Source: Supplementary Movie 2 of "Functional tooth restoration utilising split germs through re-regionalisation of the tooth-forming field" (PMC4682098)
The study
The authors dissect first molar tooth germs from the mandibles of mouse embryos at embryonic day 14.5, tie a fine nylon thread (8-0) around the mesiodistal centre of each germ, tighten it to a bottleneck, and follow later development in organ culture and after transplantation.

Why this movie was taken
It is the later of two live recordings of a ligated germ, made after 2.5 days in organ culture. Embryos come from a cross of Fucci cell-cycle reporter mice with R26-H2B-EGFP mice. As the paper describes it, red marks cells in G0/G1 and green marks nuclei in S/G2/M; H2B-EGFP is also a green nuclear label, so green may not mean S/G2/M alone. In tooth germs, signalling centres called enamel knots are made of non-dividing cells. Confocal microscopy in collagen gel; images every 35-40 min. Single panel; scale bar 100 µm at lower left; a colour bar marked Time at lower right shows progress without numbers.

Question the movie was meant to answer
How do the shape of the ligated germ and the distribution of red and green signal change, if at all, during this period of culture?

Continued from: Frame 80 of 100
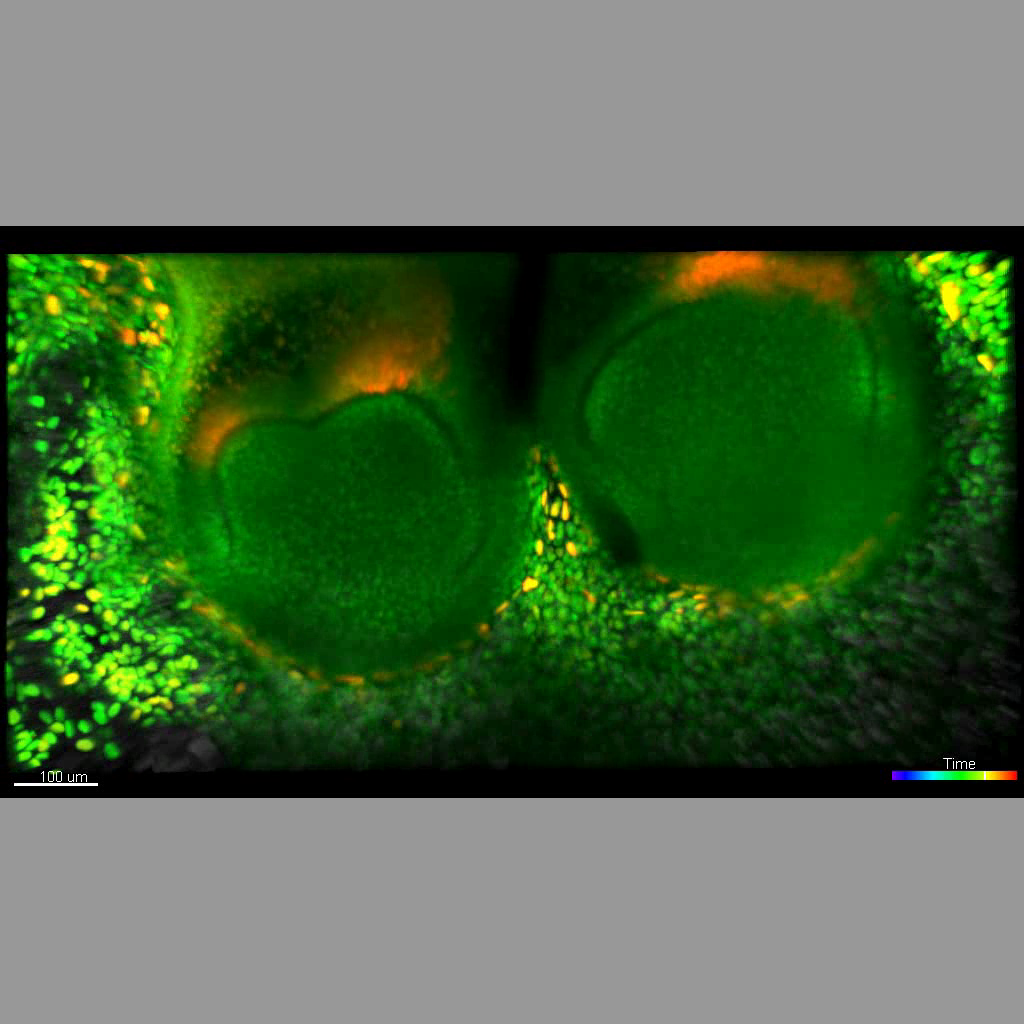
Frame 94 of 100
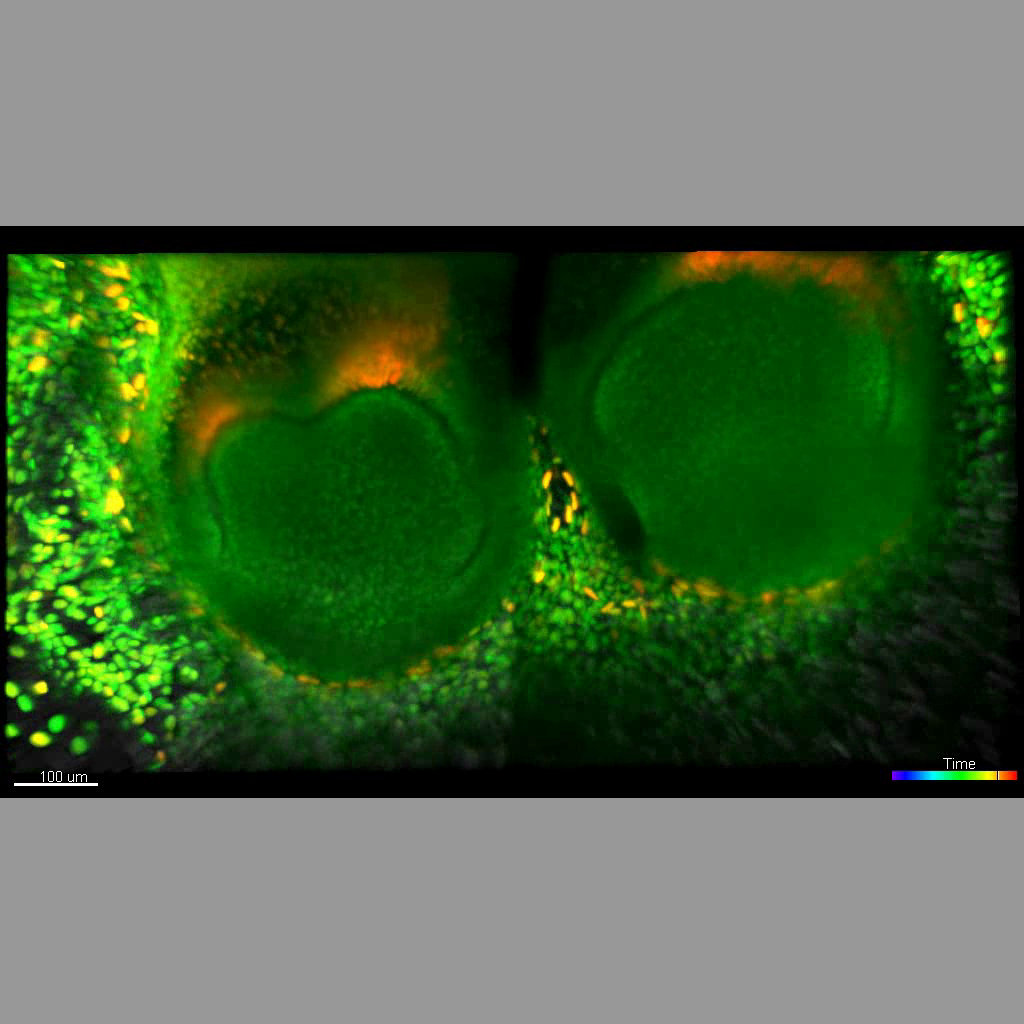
The smaller crown is consolidating its two-cusp pattern rather than adding new sites. G0/G1 epithelium still caps the crest and the shoulder, the crest cluster now looks tighter and brighter, and the almost unlabelled notch between them deepens by a few micrometres. The papilla widens as its outer flank pushes outward, and its epithelial boundary reaches slightly further down on both sides, consistent with flank growth around arrested caps.

The larger half now shows early signs of patterning beyond a single cap. Diffuse G0/G1 signal extends over its outer shoulder and down the outer flank, where there was little before, and the papilla's crest becomes shallowly scalloped, with epithelium dipping between two low peaks. This resembles the smaller half's earlier steps, so a second site may be forming, but the field's edge cuts off the cap and the signal may be partly out of focus. The papilla mostly shifts away from its neighbour, with both flanks moving the same way and a net widening near 10 µm; its crest also rises while its lower margin stays put, so some growth continues.

Mesenchyme advances about 50 µm further up between the halves, while their flanks separate only slightly. G0/G1-positive cells there line an elongated, cell-free gap, perhaps a vessel-like or fluid space, which would need an endothelial marker to identify. Similar cells also line more of the smaller half's outer flank, extending its probable follicle layer.

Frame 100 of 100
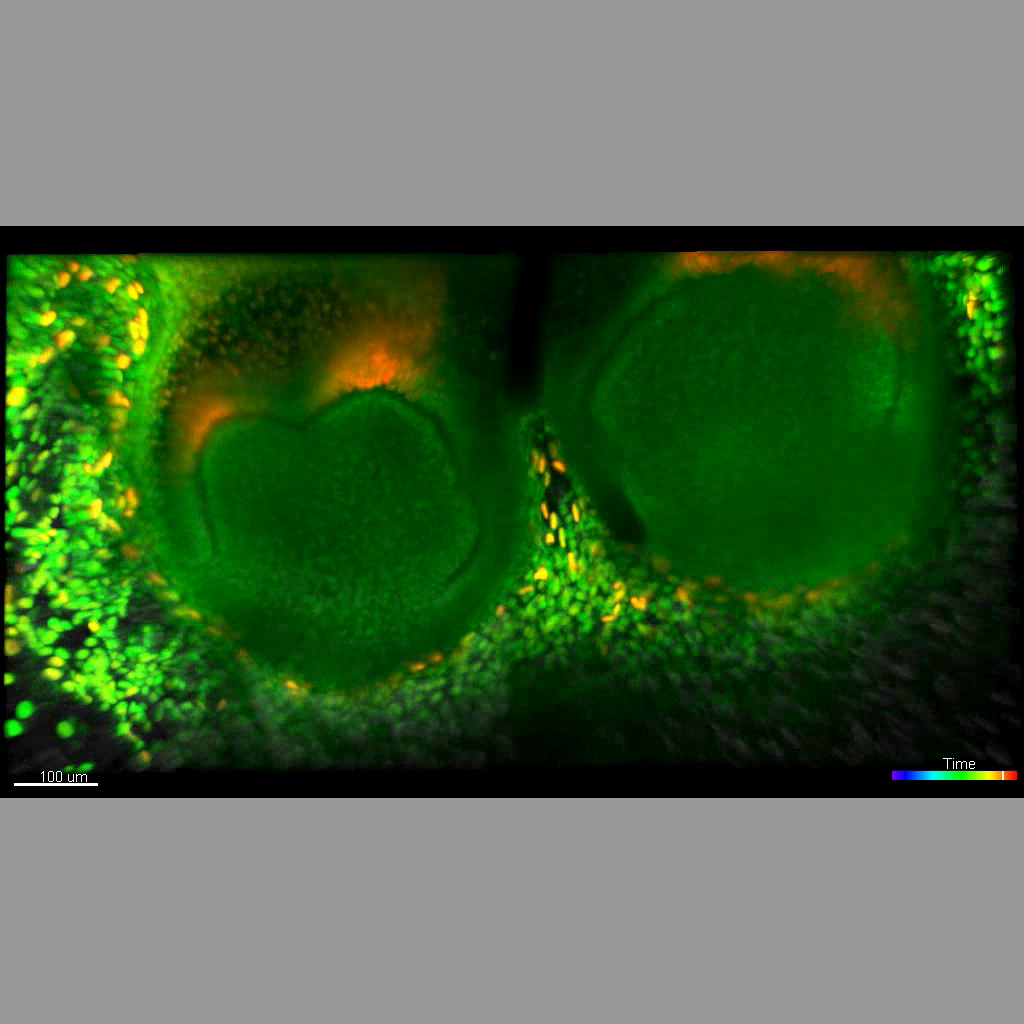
The smaller crown keeps its two-cusp pattern and its relief is still growing: G0/G1 epithelium caps crest and shoulder, and the weakly labelled notch between them deepens slightly, to about 25 µm. Both flanks of its papilla shift by similar amounts away from the larger half, so this interval adds displacement more than width. The larger papilla widens only slightly, its crest rising over a nearly fixed lower margin. G0/G1 signal spreads further down its outer flank and now rivals what remains visible over the crest, with weaker signal between. A second site is therefore possible there too, but the crest's share is cut off by the field's edge, so the comparison is uncertain.

Between the halves, the tongue's tip barely advances, while G0/G1-positive cells within it rearrange and climb. The ring they formed around the gap opens into loose files, although the gap itself remains; it may be a shifting space between migrating cells, and a vessel is not excluded. The linings under both halves become patchier, though a few such cells gather closer to the smaller half's outer flank.

Over the recording, each half retained its own quiescent epithelium and grew; the smaller gained a clear second site and the larger perhaps the start of one. That fits independent patterning, but knot identity still needs signalling markers.

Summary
A tooth germ grows by folding a largely proliferative epithelium around non-dividing enamel knots, whose secreted signals in normal molars drive growth of the neighbouring epithelium and papilla. Only 72 of the 100 frames are distinct images; the rest repeat the one before. Times below count distinct images at 35–40 min each, so the movie spans about 41–47 h. At 0 h, the ligated germ already held two papilla domes, each under its own G0/G1-positive epithelium. By about 8–9 h (frame 21), the smaller half had flanks on both sides and a few faint G0/G1 nuclei in its outer shoulder. These formed a patch by 12–14 h (frame 31), which strengthened over a lower shoulder by 18–20 h (frame 43). The dip between crest and shoulder then deepened steadily, from about 9 µm at frame 43 to 18 µm at 33–37 h (frame 80) and about 25 µm at the end. The smaller papilla widened by about a third, from roughly 250 to 330 µm. The larger half also grew, though displacement explains part of its crest's rise, and late on G0/G1 signal spread down its outer shoulder. Mesenchyme spread, lined the crowns patchily and pushed up between them.

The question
The movie answers this largely. The shape change is clear: two domes enlarge, and the smaller becomes two-lobed (frames 1, 54, 80 and 100). G0/G1 signal stays over each crest and builds up at a second site in the smaller half from about frame 21–31 onward, which the authors' caption reads as a secondary enamel knot. Cells in the mesenchymal tongue also become G0/G1-positive or bring that signal in (frames 54–100). In the larger half, the outer patch and a scalloped crest (frames 85–100) suggest a second site, but the field's edge hides part of the cap. Papilla nuclei keep the other label throughout, dimming by about a quarter, but H2B-EGFP, depth and bleaching prevent reading proliferation from it. The initial clusters formed before frame 1; in the companion recording, begun just after ligation, each half builds its own cluster, one much weaker and slower. Knot signalling and crown fate are not shown.

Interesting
The two quiescent sites in the smaller half sit about 205 µm apart and keep that distance from frame 54 to 100 while the papilla widens by about a tenth. This could reflect knot spacing by activators and inhibitors. The two sites are clear, but the mechanism is a guess. The notch may not need cell division, since valleys sharpen in cultured molars with proliferation blocked and papilla tension helps hold their shape (PMC12079774). Image Shh and Fgf4 reporters, perturb BMP or SHH signalling and remeasure the spacing, then block proliferation or cut the papilla and remeasure the notch.

Diffuse G0/G1 signal rises from each crest into the enamel organ (frames 1–54), and a dark region beside it in the smaller half fills with G0/G1-positive specks (frames 54–100). These could be an enamel cord and stellate reticulum leaving the cycle. Confidence is low to moderate, because out-of-focus light could mimic the cord. Section the germs and stain for E-cadherin and hyaluronan.

The dark band between the halves and the dark rod beside the larger one are each about 40 µm wide, near the gauge of 8-0 nylon, so both are probably the thread or its shadow rather than an open cleft. Labelled tissue is continuous between the halves beneath the band (frames 43–100), so they may still share a bottleneck. G0/G1-positive cells move up below it, perhaps follicle cells lining each crown. Confidence is moderate for the thread and low for the cells' identity and for true continuity. Image the thread by reflectance, trace follicle cells by lineage, and test whether dye or signals cross the bottleneck.

